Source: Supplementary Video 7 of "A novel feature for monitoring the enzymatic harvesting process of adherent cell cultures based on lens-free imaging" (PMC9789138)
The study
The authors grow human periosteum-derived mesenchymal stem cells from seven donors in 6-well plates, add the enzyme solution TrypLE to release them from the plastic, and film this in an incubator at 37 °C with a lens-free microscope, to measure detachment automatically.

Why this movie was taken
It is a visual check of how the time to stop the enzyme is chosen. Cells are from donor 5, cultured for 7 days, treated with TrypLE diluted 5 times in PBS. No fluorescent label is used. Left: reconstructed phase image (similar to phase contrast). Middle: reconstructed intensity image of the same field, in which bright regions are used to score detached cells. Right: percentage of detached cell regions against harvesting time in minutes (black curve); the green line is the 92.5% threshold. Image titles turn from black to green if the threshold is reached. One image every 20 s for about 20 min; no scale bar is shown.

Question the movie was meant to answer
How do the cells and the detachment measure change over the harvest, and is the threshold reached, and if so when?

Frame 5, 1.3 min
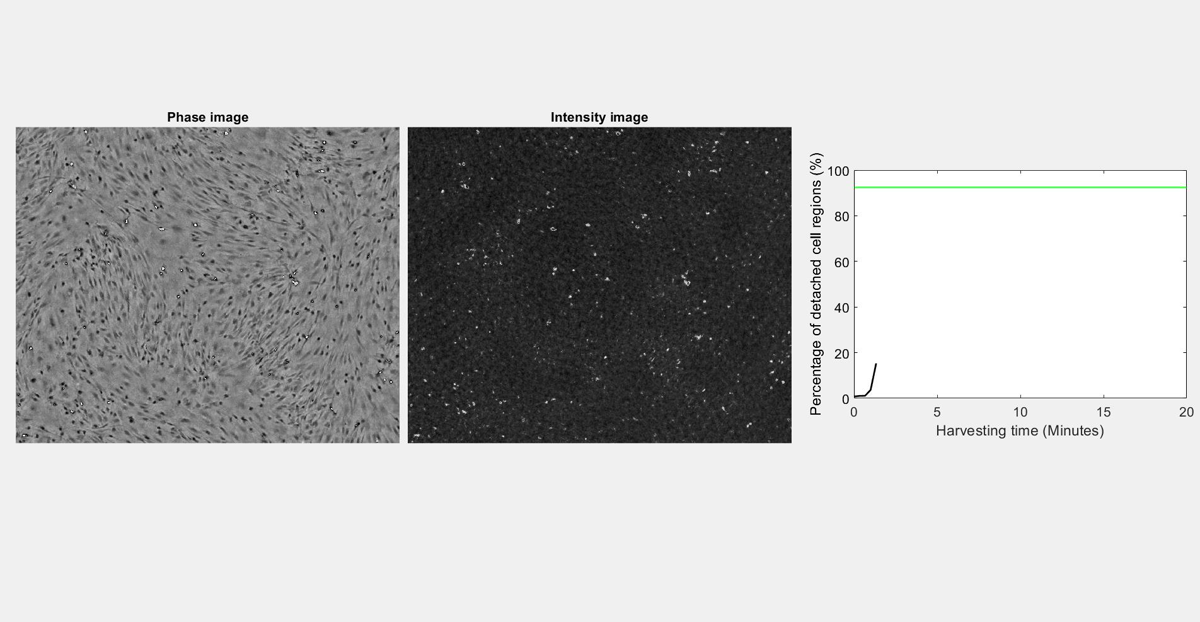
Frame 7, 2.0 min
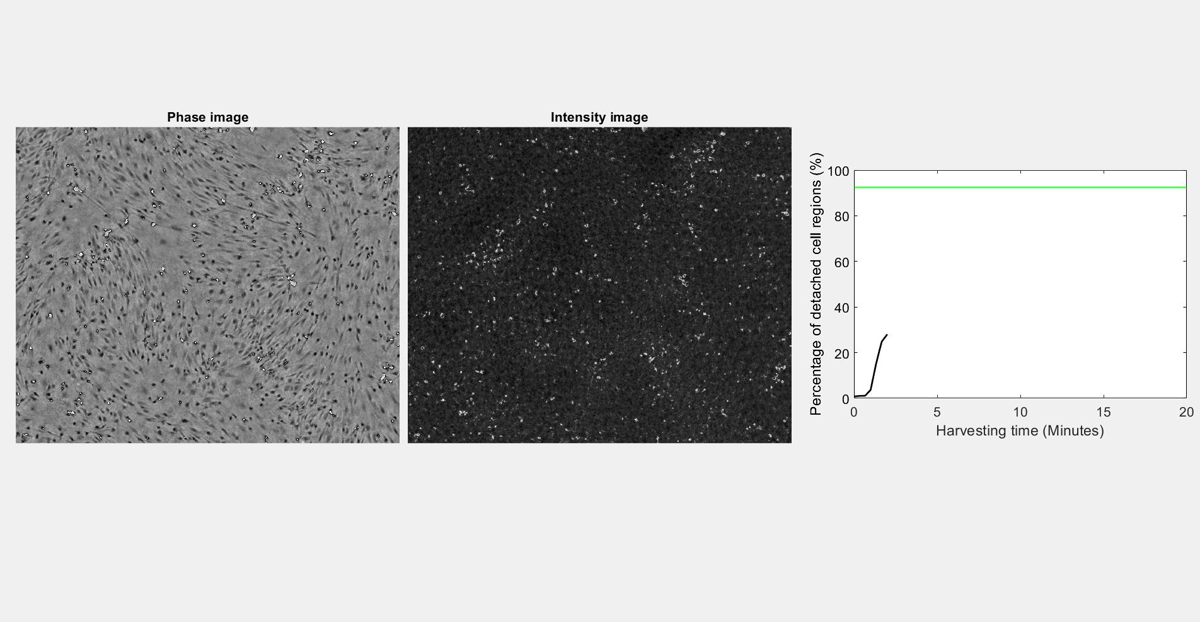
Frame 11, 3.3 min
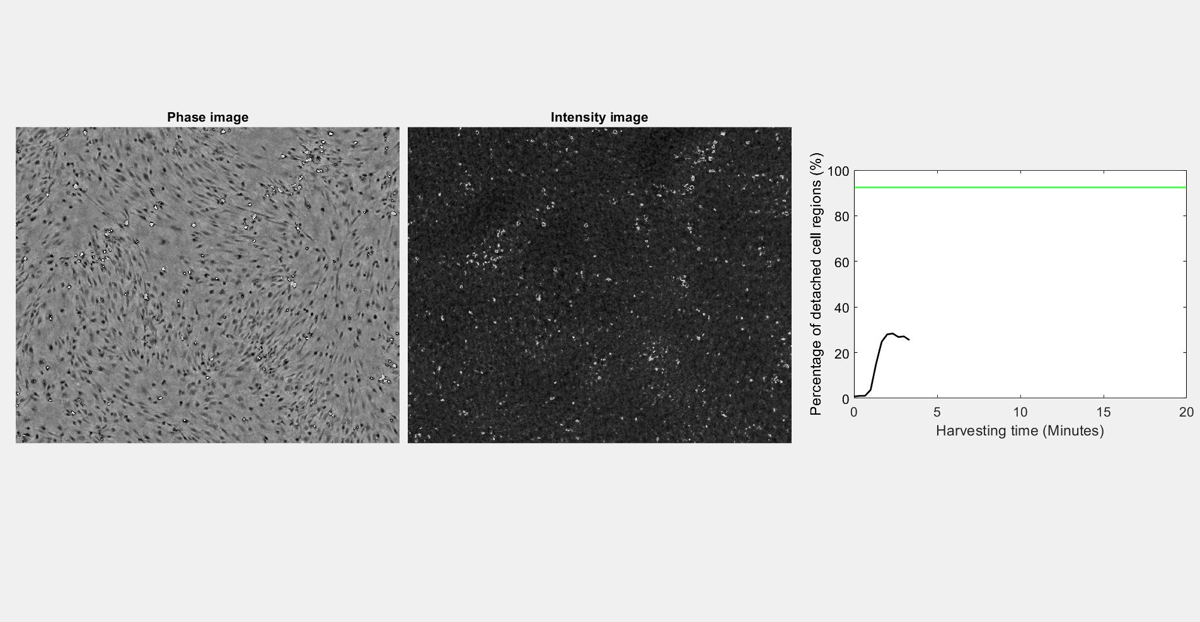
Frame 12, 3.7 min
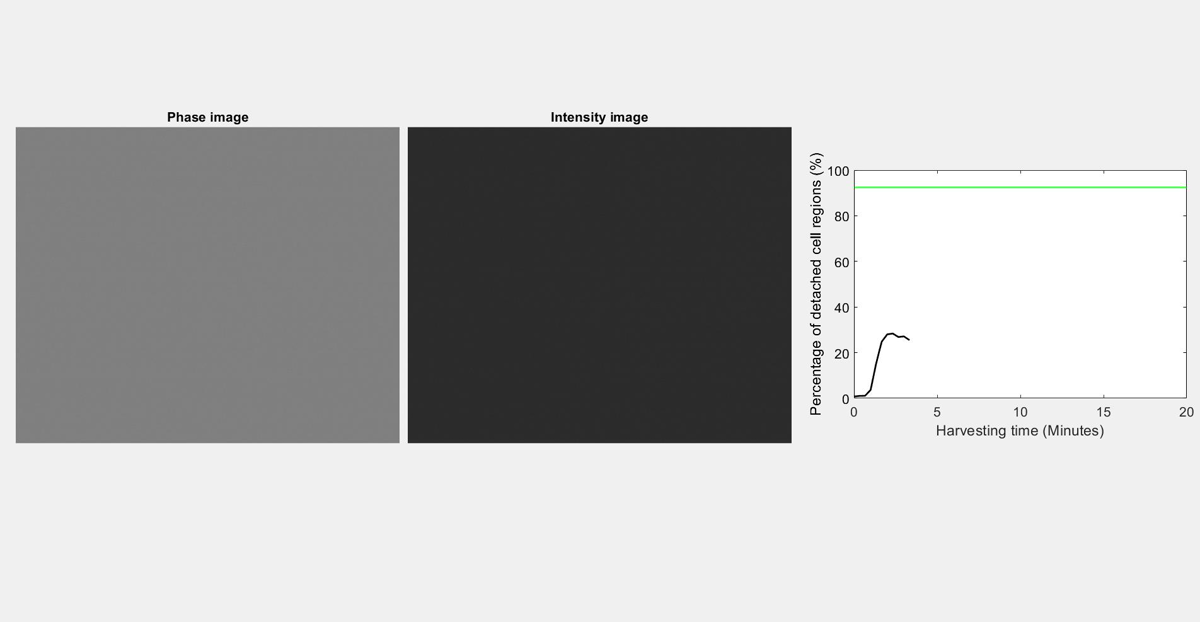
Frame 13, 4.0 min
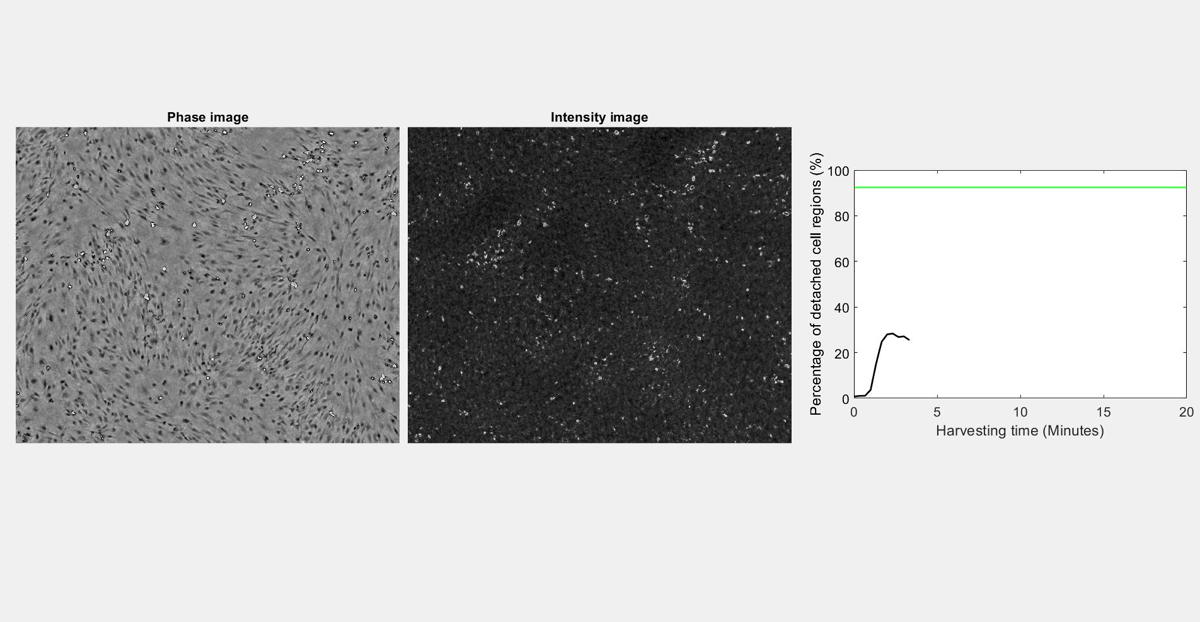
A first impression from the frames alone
An early burst that partly reverses, as if a transient contractile response preceded slow proteolysis. Seen: after a lag the score jumps about 10 points between 1.0 and 1.3 min, peaks near 28% at 2.3 min and sags to about 24% by 5.7 min. It then climbs about ten times more slowly. The notes found that dimming cells stay where they are, while other rounded cells stay bright. Established: proteolytic cutting is effectively irreversible, so loss of anchors alone predicts a monotonic rise. Trypsin-like proteases can also activate protease-activated receptors, which signal through calcium and RhoA to actomyosin and then desensitise within minutes. Inference: the burst may be a synchronous, transient contraction, with true adhesion failure dominating only from about 6 min. It could be triggered by protease-activated receptors, calcium chelation, or the medium change. If so, an early score could mistake signalling for release. Nothing in the movie identifies the trigger.

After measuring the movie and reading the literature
Rounded cells briefly fade, then release
In one well of stem cells being lifted off plastic by enzyme, 70 of 316 cells that had turned bright and rounded by two minutes faded again in place over the next three minutes; the authors already report this dip as a 're-attachment phase', and its cause is untested.

Untested first: nothing in these movies tests contraction, receptor signalling, calcium, temperature or adhesion, and raw holograms for refocusing are not supplied. What follows is about one well.

The observation holds. In donor 5 cells (day 7, diluted TrypLE), the score rises from 5% at 1.0 min to 28% at 2.3 min, sinks to 24% by 5.7 min, then climbs about ten times more slowly to 57%. Masks in Supplementary Video 3, the same condition, give the same shape: detached area falls 13% while segmented cell area grows 5.6%, so a minor part of the dip is a growing denominator.

Tracking shows what changes. Of 316 cells bright at frame 8, 70 (22%) dimmed by frame 18, while 38 others brightened. The same rule later finds 1.5-3.4% dimming, so regression to the mean is not the main cause. Dimmed cells stay in place and their phase contrast weakens. By the end 48 of the 70 are bright, but so are 51% of cells never bright before, so re-brightening is not special to them.

My reading is that some cells round partly, keep some anchors, and relax or flatten before final release (about 55%). Several results speak against it. Lengthening is half a pixel. Aspect ratio does not return, in the dimmed cells or the population. The authors' circularity curve for the undiluted donor 5 well has no dip. And 0 of 3 other independent wells show the dimming (0-4%). Lowering of tethered round cells after fluid addition is a serious rival (about 27%).

Contraction is plausible from other systems: ROCK-dependent rounding in HeLa, blebbistatin-delayed trypsin rounding, an initial transient contraction to PAR2 agonist in smooth muscle. Here it is an idea only (about 20%), the receptor less so (about 5%). Chelation, temperature and the dry-well step could look the same. 'Proteolysis predicts a monotonic rise' is also too strong, because the score is an optical proxy, not a count of cut bonds.

Score dips occur in 2 of 4 independent wells opened: donor 3 day 5, and marginally donor 2 day 3; not donor 4 day 5 or donor 6 day 7.

The nearest known work is the source itself. Fig. 7a plots this exact curve, and the text calls it a 'stationary/re-attachment phase' reported for the first time. Left as new is only the count of cells dimming in place. The decisive test is harvest with and without a myosin or ROCK inhibitor, with PBS and chelator controls, imaging adhesion directly.

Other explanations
1. Height change: tethered round cells lifted when fluid is added settle back and lose brightness without changing adhesion. For: cells stay put, outline hardly changes, the score is focus-dependent. Against: phase depth also falls and the change takes 3 min; neither is decisive. About 27%.
2. Score artefact from a growing cell mask. For: mask grows 5.6%; in Video 1 bright area is flat (3.88 to 3.84%) while the score falls 5 points, so it may matter more there. Against here: green area and blob count fall. About 13% as main cause.
3. Global focus, normalisation or drift. Against: the 183 'attached' cells keep depth (56 to 55), drift is 0.3 px or less. Caution: that group was chosen partly for staying dim at frame 18; selected on the start frame only, the palest cells deepen (+5) while darker ones fade (-6.5), opposite signs that are partly regression. About 5%.
Triggers (separate question, none separable here): proteolysis, chelation, receptor, or temperature/dry-well shock (the well is left dry, then solution is added and the incubator closed).
Mixed fast and slow cells (the authors' idea) explains two rates but not a fall.

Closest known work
Nearest: PMC9789138 (source, opened, read to most of the Discussion): same curve and same name for the dip. Left as new: only the count of cells dimming in place in one well; the mechanism is untested.
PMC10165398 (opened, passages): partial adhesion loss under Accutase or EDTA leads to ROCK-dependent rounding in HeLa; no reversal during treatment in the passages read.
PMC3517853 (opened, passages): sigmoidal trypsin de-adhesion with two time constants, delayed by blebbistatin; no dip in the passages read.
PMC3688948 (opened, passages): PAR2 agonist gives initial transient then sustained contraction in gastric smooth muscle; no harvest.
PMC11365101 (abstract only): early cytoplasmic changes under trypsin in MDCK cells.
The nine searches run found no other report of re-attachment during trypsin; this is not proof of absence.

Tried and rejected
Rejected for this movie: drift, blank frames 12 and 14 (decline on both sides), regression to the mean as main cause of dimming (later windows 1.5-3.4%), mask growth as sole cause, global focus (less firmly, see rivals).
Against my reading: no return of aspect ratio; no circularity dip; 0 of 3 other independent wells show cell-level dimming; 38 cells brighten in the same window; late re-brightening of dimmed cells (69%) is not far above never-bright attached cells (51%) and below never-bright dark cells (73%, n=15).
Not relied on: 'never bright, dark' cells (n=15, selected for darkness; the darkest cells lose depth in every window). Output of a check was cut before Video 6's cell tracking.

